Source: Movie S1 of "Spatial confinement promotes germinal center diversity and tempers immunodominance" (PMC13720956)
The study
The authors use mice with defects in the Gα13 signalling pathway, which helps confine B cells to GCs in lymph nodes, and ask what confinement does for the GC response. They compare these with control mice by live imaging and sequencing.

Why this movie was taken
It is a control recording (Gna13 fl/+ Cre-ERT2 S1pr2 Rosa26 Ai14/+). Mice were immunized in the footpad with NP-KLH in alum, given tamoxifen on days 15 and 17 to switch on tdTomato in GC B cells, and the popliteal lymph node was explanted and imaged on day 19 by multiphoton microscopy. Orange: tdTomato (Ai14+) cells; tight orange clusters are GCs. Green: second harmonic signal. Gray spheres and trailing gray lines (past 350 s) mark cells tracked outside or near GC borders; static or low-displacement cells were filtered from tracking. Single view of a 65 µm stack, one stack every 38 s for about 45 min. Clock in min:sec. Scale bar 50 µm.

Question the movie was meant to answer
How do labelled cells outside or near the GC borders move in a control lymph node, and where do they go relative to the GCs?

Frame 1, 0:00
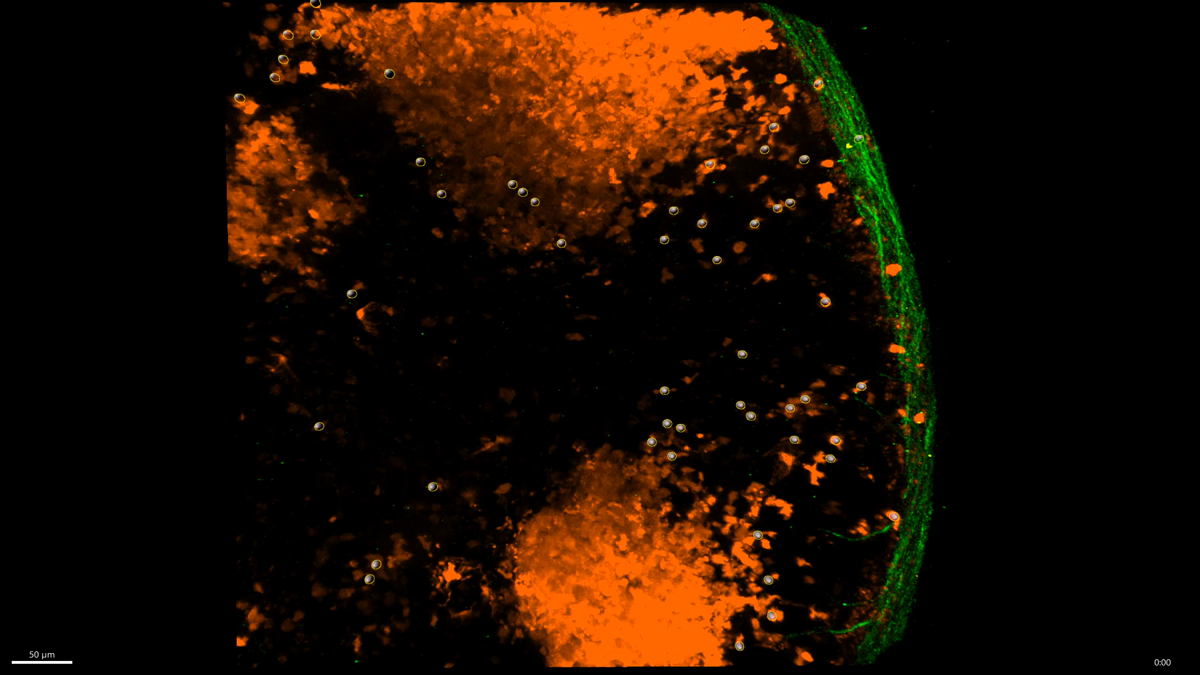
Germinal centers (GCs) are compact sites inside lymph node B cell follicles where B cells divide, mutate their antibody genes and compete for antigen and T cell help. Work elsewhere shows that S1PR2, signalling through Gα13 to Rho, restrains migration and holds GC B cells where S1P is low, while follicular chemoattractants such as CXCL13 organise them within the follicle. These control cells should keep one working Gna13 allele after Cre acts, so the movie tests how far labelled cells roam with confinement largely intact.

S1pr2-driven Cre marked cells permanently two to four days earlier, so tdTomato reports GC history, not current GC identity. Labelled cells outside could be strayed GC B cells, memory precursors, plasma cells or some T follicular helper cells, which also express S1pr2.

At the start, most labelled cells are packed into three GCs, two of them large, with a dark, sparsely labelled territory between them, presumably follicle full of unlabelled cells. The borders are not sealed: scattered single cells occupy the zone between the large GCs and the collagenous capsule, and a few lie against the capsule itself. Larger, branched bright bodies may be macrophages holding engulfed tdTomato. The tracked cells' directions are still unknown.

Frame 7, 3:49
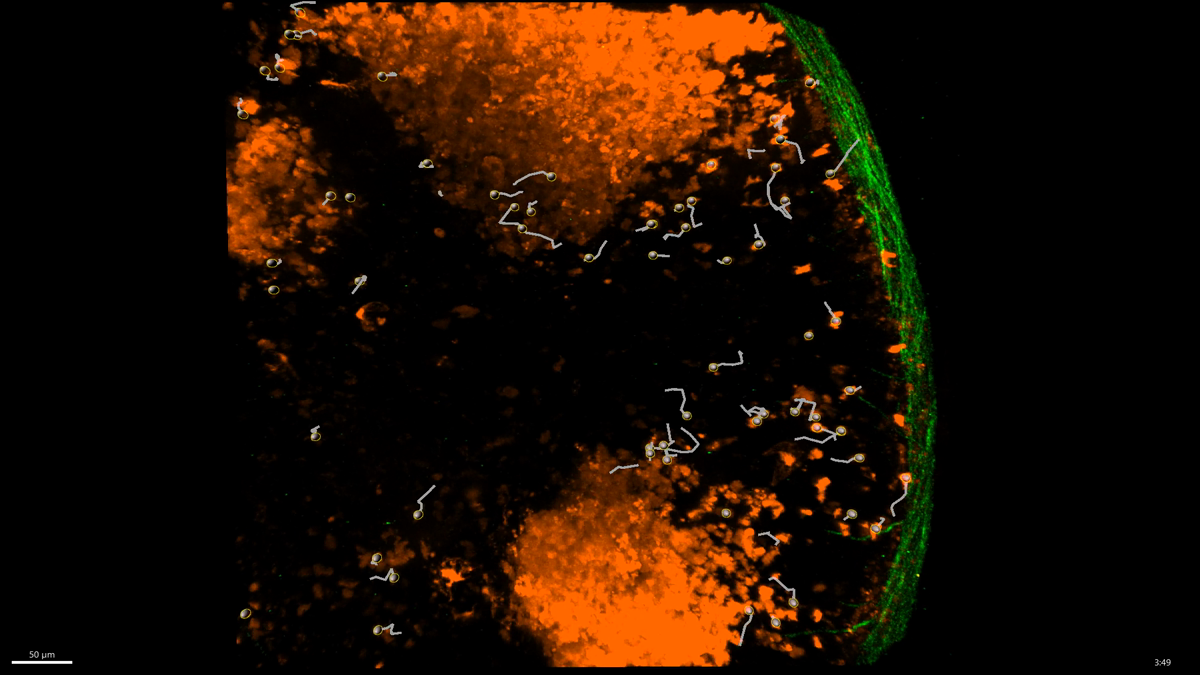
Labelled cells outside the GCs are actively crawling, and their routes turn and double back with no shared direction, so this is not a one-way exodus. The more mobile ones cover about 20–40 µm in under four minutes, an amoeboid pace typical of lymphocytes in other lymph node imaging, though slow cells were filtered out.

Beside the lower GC, several cells move toward its border and gather there; one swings outward, then curves back, and another reaches the dim GC edge before its track stops. Nearer the capsule, neighbouring cells head the other way. One cell leaves the capsule for the follicle, while another crawls roughly 30 µm along it.

Meanwhile the GCs keep their outlines, so the traffic is confined to small numbers around stable clusters. Cells returning to the edge probably still respond to confinement cues, but random turning could look the same over so few minutes. In a projected stack, overlap with a GC does not prove entry.

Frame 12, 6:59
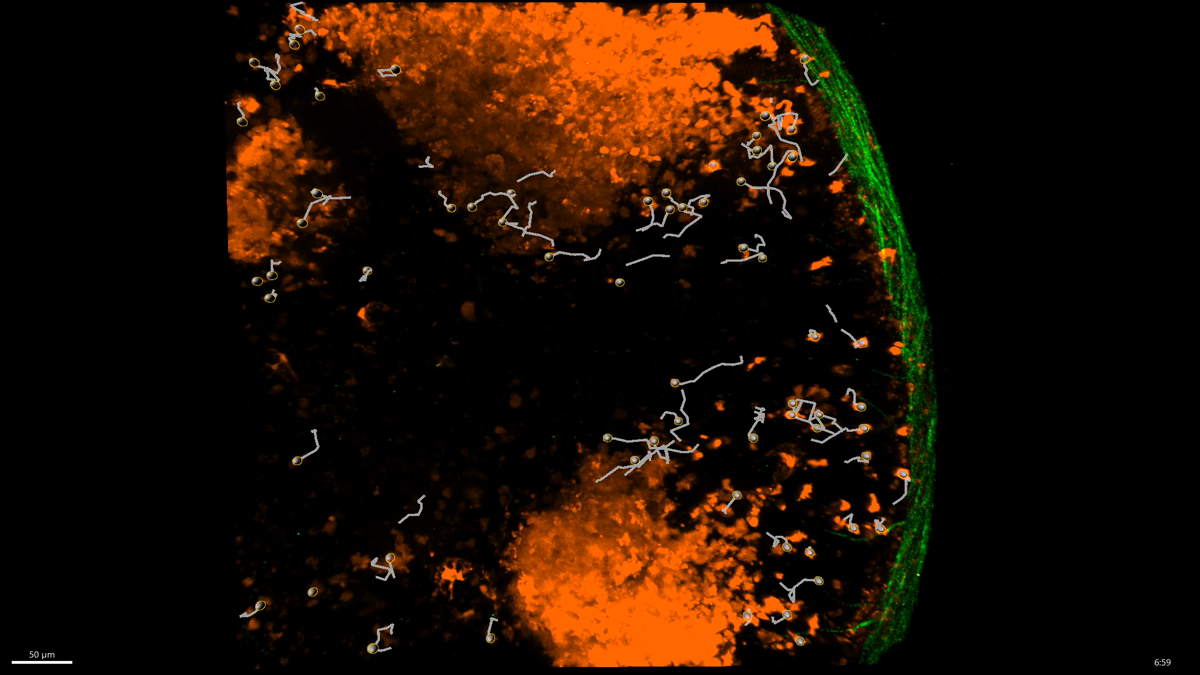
The traffic continues in all directions, and around the GCs cells move off about as readily as they approach, so there is exchange at the borders but no net pull. The clearest inbound cell crosses the open follicle toward the lower GC, covering about 35 µm in three minutes with few turns. At that GC's tip, the gathered cells fan out along the dim edge, while a cell beside the small GC moves inside its outline, a possible re-entry. Along the upper GC, several skirt or overlap the border, and others leave it.

Cells on the capsule side explore more locally: some loop back within a small patch, and the cell that had crawled along the capsule has nearly stopped. A few still go outward.

Balanced inward and outward moves fit random crawling. Gα13-mediated braking at the border could still hold some cells there without drawing others in, as could contact with stromal networks. The stable GC outlines suggest little net loss so far. Some tracks have ended, leaving those cells' fates unknown.

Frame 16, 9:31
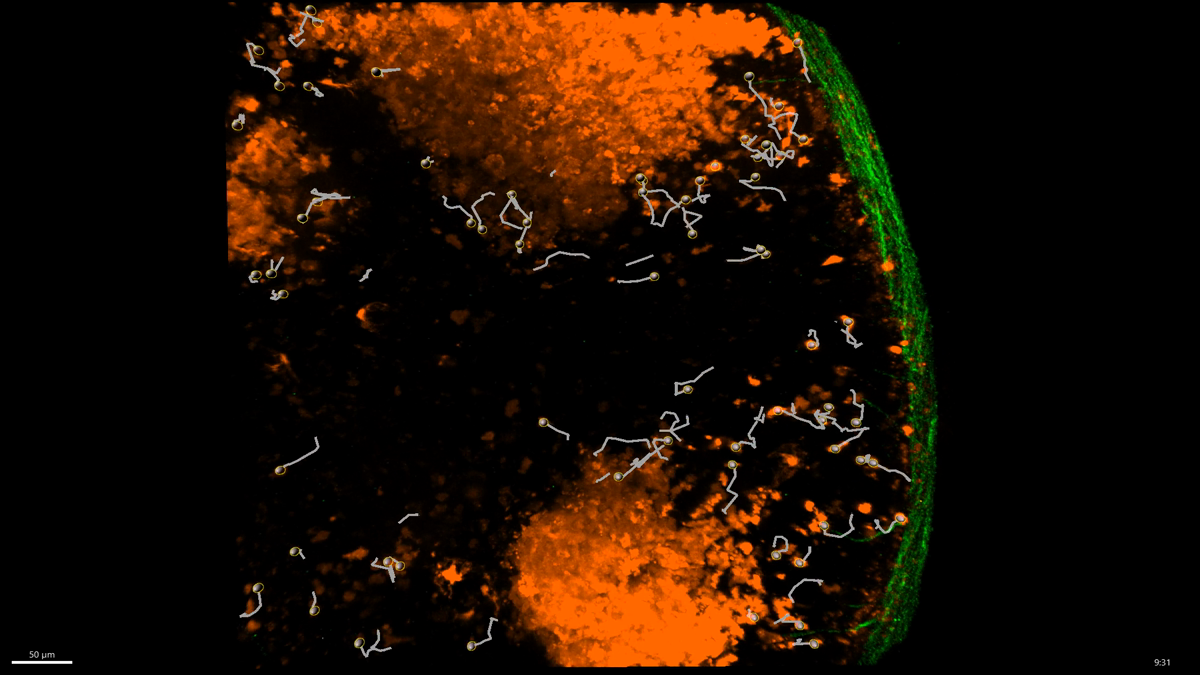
The border of the lower GC now shows traffic both ways, so the pull toward it looks weak or short-range. The cell that seemed set to return pauses well short of the edge and turns back on itself, so its earlier straight run did not mean arrival. At the GC tip, one cell moves farther over the dim edge while another crawls away into the follicle, and a third leaves the ragged capsule-facing side.

Below the upper GC, a cell crosses about 30 µm of follicle on a straight path but stays roughly 50 µm outside the dim border, passing the GC without turning to it. At the margin itself, others creep 15–20 µm over or along the dim edge.

Near the capsule, one cell crawls inward while another reaches the collagen, so the capsule is probably neither a trap nor a common destination.

The GC outlines remain stable. Intact Gα13 signalling could act mainly as a local brake near the border, with persistent random crawling beyond it. The outbound cells could also be exiting memory or plasma cells, which this label cannot separate.

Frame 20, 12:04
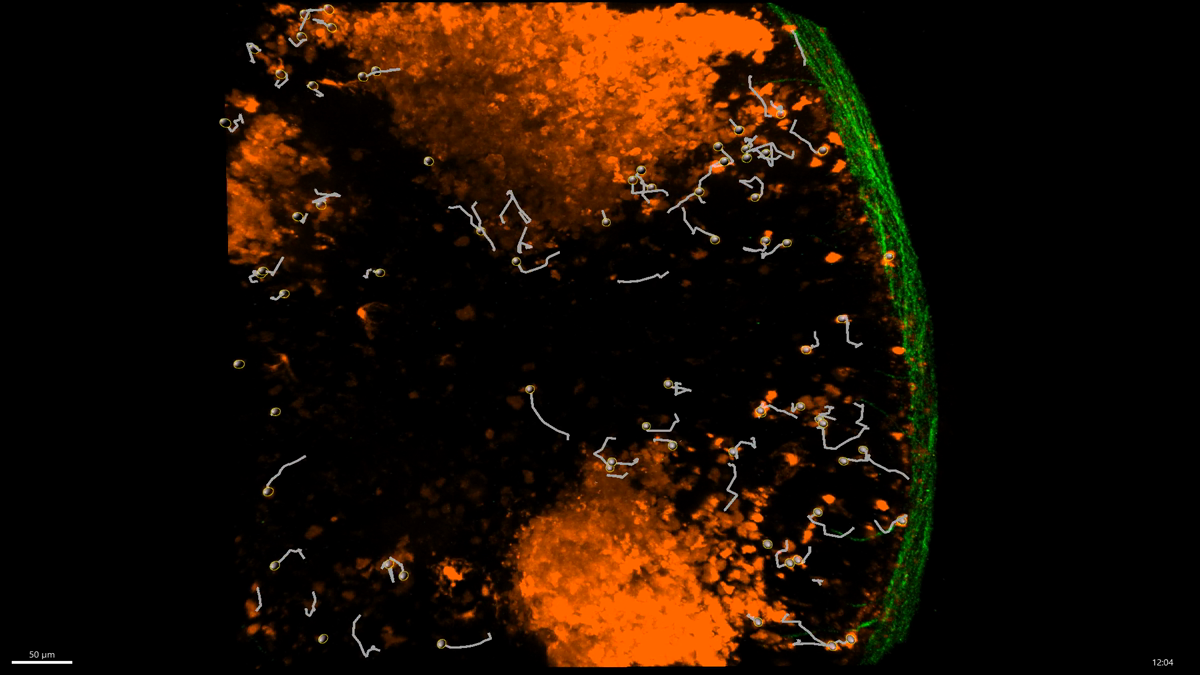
Cells around the GCs now move outward more often than inward, and those at the upper GC border crawl along it rather than through it. One cell at the capsule-side margin, with another behind it, travels about 25 µm along the edge toward the capsule without visibly entering, while a small group over the margin barely shifts. A neighbour moves away into the follicle, then slows.

At the lower GC, a few cells stay over the dim tip. The cell that had left keeps going, adding about 30 µm on a fairly straight path before slowing in open follicle. On the ragged side, two cells each crawl roughly 25–30 µm toward the capsule. The cell already against the collagen lingers, as another continues inward.

This weakens the idea of a general return. Gα13 signalling is probably slowing or turning some cells near the border, though crowding or stromal guidance could also hold or steer the pair at the edge. The outward cells may be emigrants or simply wandering. Both large GCs keep their outlines.

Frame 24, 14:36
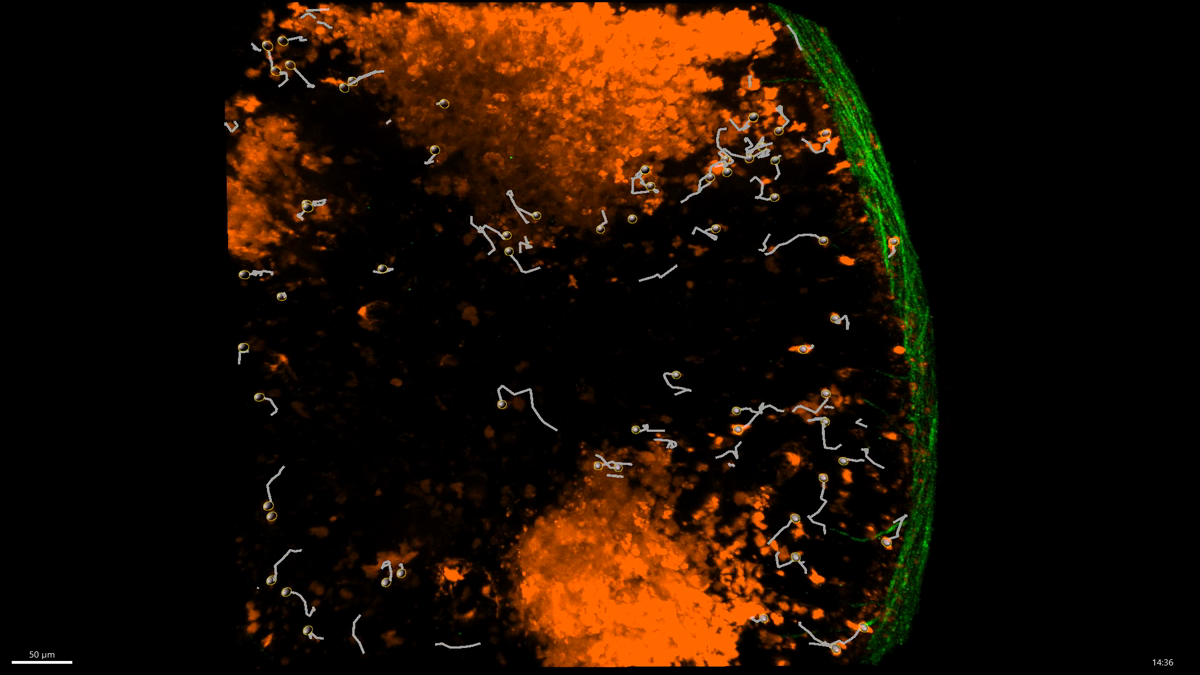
The gap between the lower GC and the capsule is acting as two-way mixing ground rather than an exit lane. A cell from the ragged GC side heads about 30 µm outward, fast at first and then slowing. Another, earlier coming in from the capsule, turns and runs about 30 µm roughly parallel to it, while a cell peels off the collagen and two more crawl inward toward the follicle. Near the upper GC, one cell travels about 30 µm toward the capsule.

The emigrant from the lower GC tip keeps going but zigzags, slows and finally turns, so its straight run did not become sustained departure. Those over the dim tip barely shift.

Such run-and-turn motion fits lymphocytes crawling on a stromal network without a strong shared gradient, with any Gα13-dependent braking probably acting closer to the GC. That is inferred, since no signalling is reported here. Both large GCs remain compact.

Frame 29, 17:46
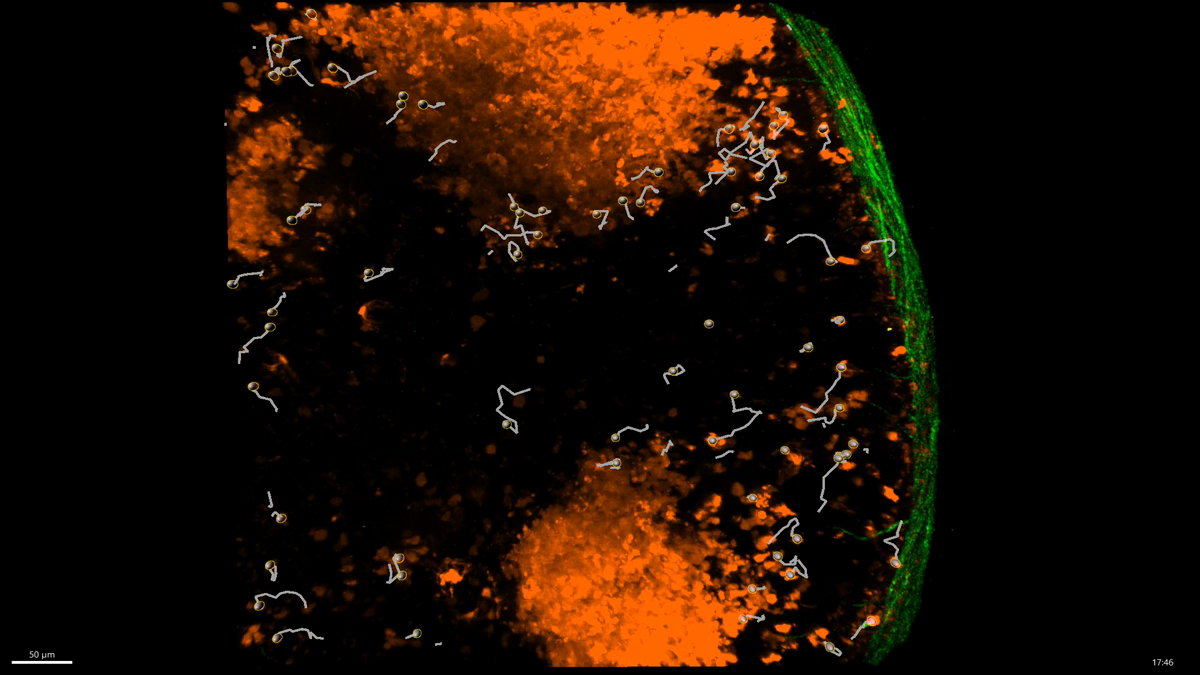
Cells beyond the GCs keep reversing before they get far, so outward movement is not building into departure. On the ragged side of the lower GC, the cell that had run toward the capsule pauses and then backtracks about 15 µm. The older emigrant from the GC tip also heads partway back, then turns again in open follicle. Near the capsule, a cell leaves the collagen and crawls about 25 µm inward, while the cell from the upper GC side that was heading toward it bends to run roughly parallel to the capsule.

Neighbouring cells still choose differently. Of two beside the lower GC, one crawls about 25 µm toward its margin and the other turns away. Another nears the GC tip, and one outside the upper GC moves toward its margin, where several linger.

The reversals far from a border are probably ordinary lymphocyte turning, so they need no Gα13 signal; lingering at the edge fits local braking better. Both large GCs keep their outlines.

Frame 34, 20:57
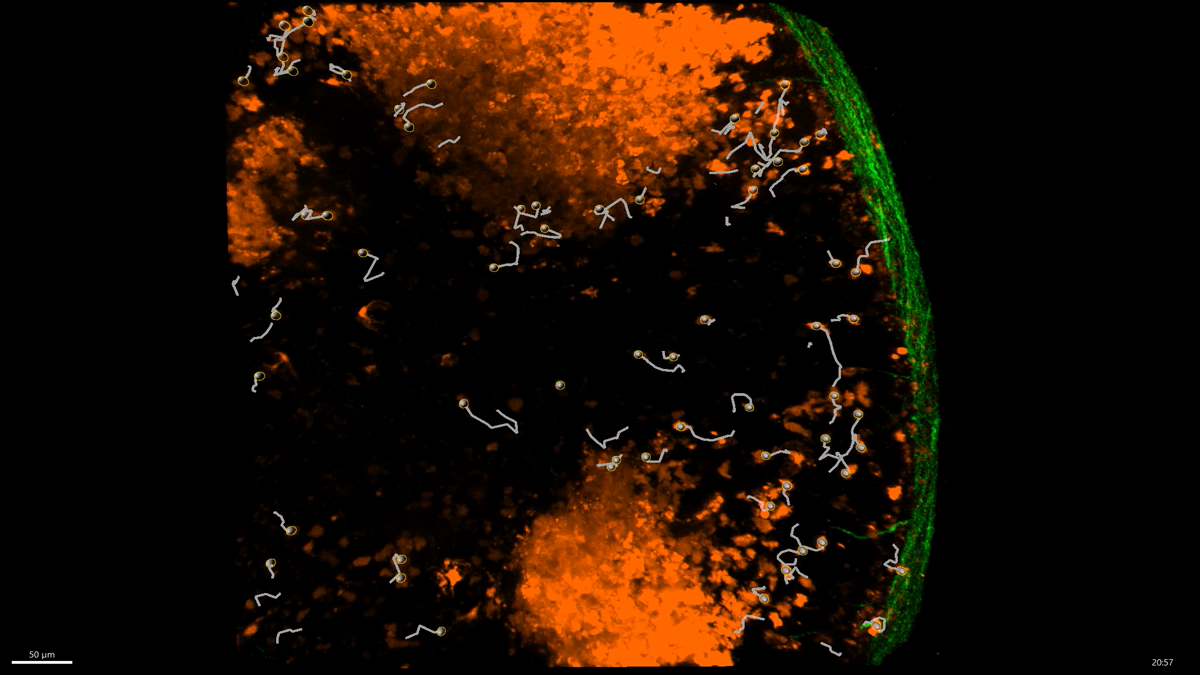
The follicle around the GCs lets cells move away as readily as it turns them back. The older emigrant from the lower GC tip, which had begun to return, now runs about 40 µm farther into open follicle. This weakens my last reading that reversals keep outward movement from building.

At the lower GC, one cell keeps crawling toward the tip but slows just outside it, while its neighbour that turned away curls back. Another skirts the tip and turns outward. A cell at the small GC's edge crawls roughly 30 µm outward; several at the upper GC margin linger. Near the capsule, one cell runs about 40 µm parallel to the collagen before bending inward, and another leaves the collagen.

Slowing at the edge could reflect Gα13 braking, but stromal contact or crowding could cause it too. Farther out, persistent random crawling probably suffices. Both large GCs stay compact. The small GC has faded, its visible section down by about a fifth since the start; no matching rise of labelled cells appears around it, so depth drift is likelier than emptying.

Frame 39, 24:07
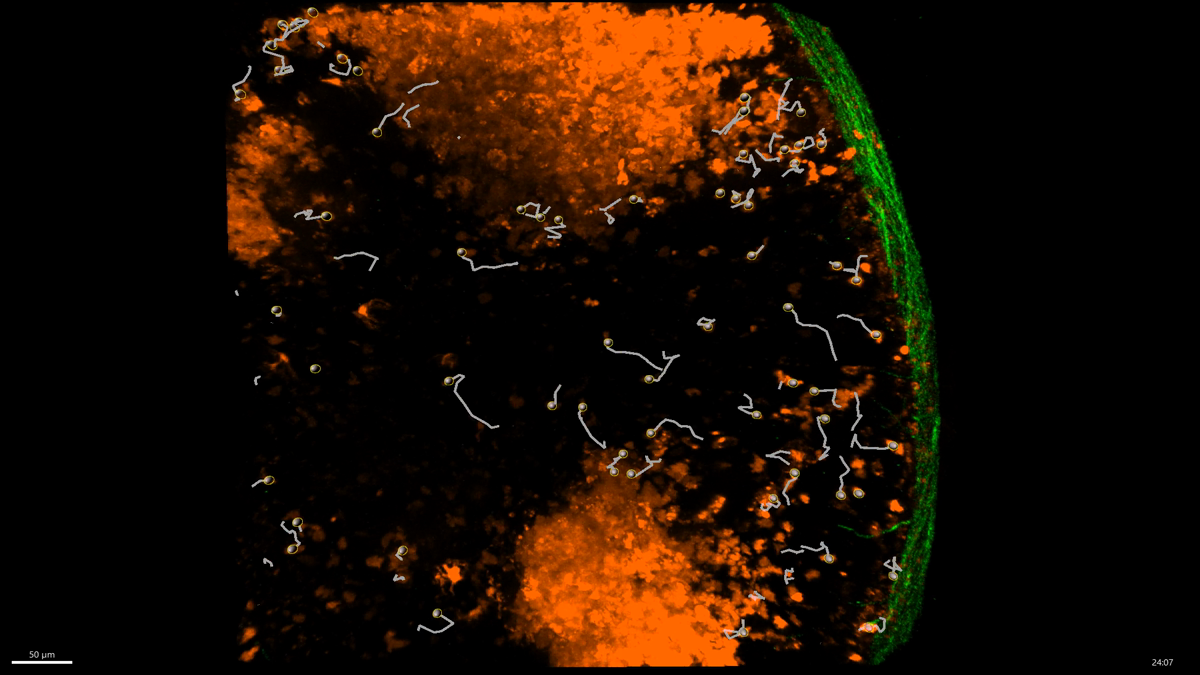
Cells at the GC borders and in open follicle are still making separate choices, so the exchange looks like local exploration rather than directed return or exit. At the lower GC tip, the inbound cell resumes after its pause but curves around the edge, while another moves about 20 µm deeper over the dim tip. The cell that had skirted the tip and turned outward creeps a little farther away and nearly stalls. The older emigrant covers roughly 20 µm more, then hooks around.

Below the upper GC, one cell crawls about 30 µm roughly parallel to the border but 30–40 µm outside it, then bends toward it. Near the capsule, two cells crawl about 25 µm to the collagen as another turns inward into the follicle.

Such different choices by neighbours argue against one dominant attractant. Each cell's polarity and stromal contacts probably set its turns; Gα13 braking at the edge remains possible but untested here. Both large GCs remain compact.

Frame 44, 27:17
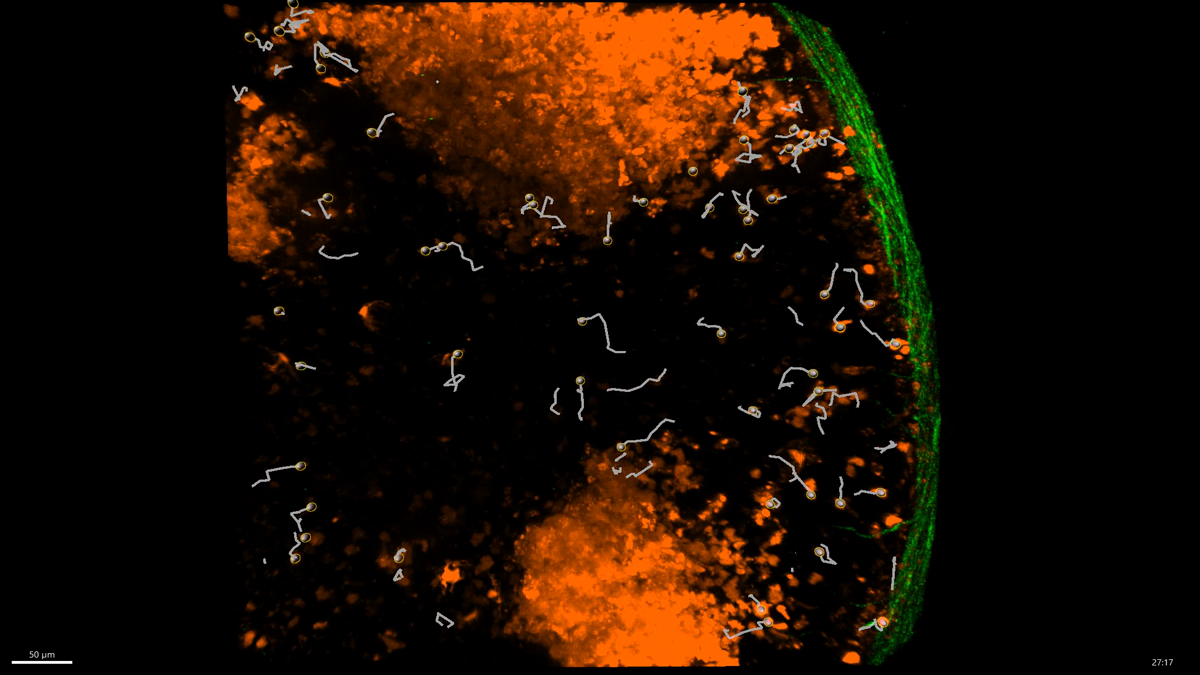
Cells outside the GCs still explore by runs and turns, and some slow where they meet a border. At the lower GC, the inbound cell that had been curving around the edge crawls about 25 µm to the dim tip and nearly stops there. That fits local Gα13 braking, but cells also slow in open follicle, so slowing alone cannot identify the cue. The cells already over this tip shift by only a few micrometres while they are marked, but their markers drop out in places, so I cannot say whether they were retained or entered.

Away from that border, the older emigrant circles in place, then heads about 25 µm toward the upper GC side. One neighbour crawls roughly 25 µm deeper into the follicle, while a cell just outside the upper GC moves about 20 µm outward.

Near the capsule, two neighbours part, one inward and one toward the collagen, where another cell stalls. Their divergence again suggests individual steering rather than a shared attractant. Both large GCs remain compact.

